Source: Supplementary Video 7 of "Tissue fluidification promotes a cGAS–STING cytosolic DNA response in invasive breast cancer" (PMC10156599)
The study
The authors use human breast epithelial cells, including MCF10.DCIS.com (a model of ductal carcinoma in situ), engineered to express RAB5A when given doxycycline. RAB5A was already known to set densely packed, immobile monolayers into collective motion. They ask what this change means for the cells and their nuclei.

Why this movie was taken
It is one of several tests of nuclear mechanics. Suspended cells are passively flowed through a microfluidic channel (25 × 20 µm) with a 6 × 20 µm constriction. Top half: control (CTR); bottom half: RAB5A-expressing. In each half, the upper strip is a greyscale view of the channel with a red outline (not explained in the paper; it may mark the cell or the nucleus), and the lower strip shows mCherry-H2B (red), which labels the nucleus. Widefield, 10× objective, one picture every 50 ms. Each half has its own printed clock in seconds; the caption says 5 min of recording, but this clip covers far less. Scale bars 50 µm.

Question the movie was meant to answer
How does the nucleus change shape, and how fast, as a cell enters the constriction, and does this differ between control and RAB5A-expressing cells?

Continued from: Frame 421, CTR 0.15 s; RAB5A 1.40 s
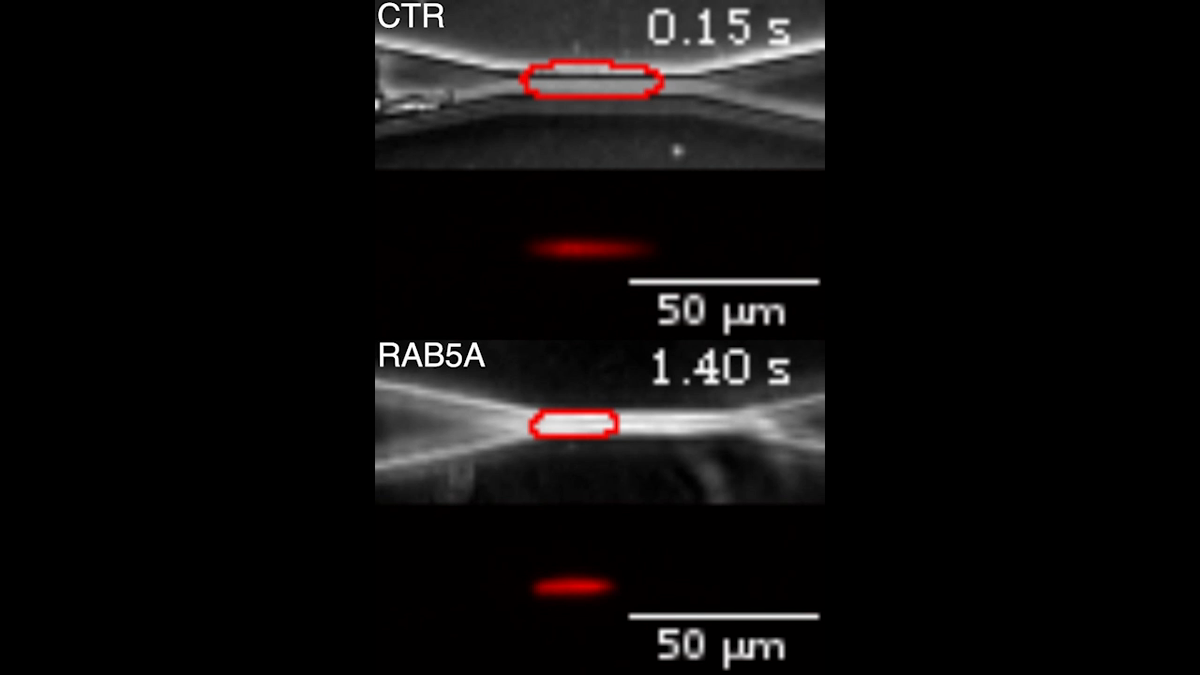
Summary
Fluid flow pushes each suspended breast epithelial cell into a slit narrower than its nucleus, so entry depends on driving pressure, cell and nuclear size, wall friction and how readily the cortex, cytoplasm and nucleus deform. mCherry-H2B reports the shape of the chromatin; the cell bodies are not visible.

The control nucleus, already tapered at the mouth at 0.00 s (about 14 by 7 µm), is squeezed into a rod about 16.5 by 6 µm by 0.10 s, then shoots fully into the slit by 0.15 s, moving about 19 µm in 50 ms. Its apparent 27–34 µm length there may be mostly motion smear.

The RAB5A nucleus begins upstream as a plump oval, about 16 by 11 µm. It surges briefly at 0.20–0.30 s, forms a teardrop by 0.35 s and reaches the mouth with its tip at about 0.55 s. It slows to about 0.6 µm per 50 ms near 0.70 s, then gradually speeds up as its rear slims. By 1.35–1.40 s it is a rod about 22 by 5 µm, moving at about 1.6 µm per 50 ms with its tail still just short of the slit. Both nuclei yield front first, but only the control shows a sudden release.

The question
Partly. Both nuclei become rods 5–6 µm wide. With its front at the mouth at 0.00 s, the control nucleus is fully inside by 0.15 s (0.00, 0.10 and 0.15 s). The RAB5A nucleus takes more than 0.85 s from its tip reaching the mouth, and the last 2–3 µm are still outside when the clip ends (0.55 to 1.40 s; intermediate shapes at 0.75 and 1.15 s). Entry is therefore slower in this RAB5A cell.

In other work, RAB5A-expressing cells in spreading monolayers had stiffer nuclei by nanoindentation (PMC12442610), which would fit. The movie itself cannot attribute the delay to RAB5A or to nuclear stiffness. It shows one cell per condition, the RAB5A nucleus looks larger, the control was already partly deformed, pressure isn't shown, and the control sequence stops at 0.15 s. Neither exit nor shape recovery is seen.

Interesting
1. The RAB5A nucleus loses about a fifth to a third of its projected area, from about 127 to 89 µm² at one fixed contour, while the control's hardly changes up to 0.10 s. It could be expanding into the channel depth or losing water. Its total H2B signal also falls by about a quarter, so bleaching or loss of focus may shrink the apparent area too. Direction is fairly sure, cause unknown. Fast confocal volume imaging would separate these.

2. H2B signal, brightest near the RAB5A nucleus's rear at 1.15 s, peaks in its front half by 1.35–1.40 s. Chromatin may flow forward inside the envelope, or thickness and focus may change. I'm fairly sure of the pattern, not the cause. Tracking labelled loci with a lamin marker, and comparing decondensed chromatin or lamin A/C depletion, would test it.

3. The control nucleus is released within 50 ms of narrowing to about 6 µm, while the RAB5A nucleus reaches that width at 1.15 s and only speeds up gradually over the next 0.25 s. Wall friction, a bulkier cell body, lower pressure or nuclear viscosity could explain this; aspirated nuclei of other cells respond over about 2 s (PMC7175345), so viscosity is plausible on this timescale. Confidence is low. Membrane labelling, measured pressure, coated walls and many size-matched cells, plus isolated nuclei, would separate these.

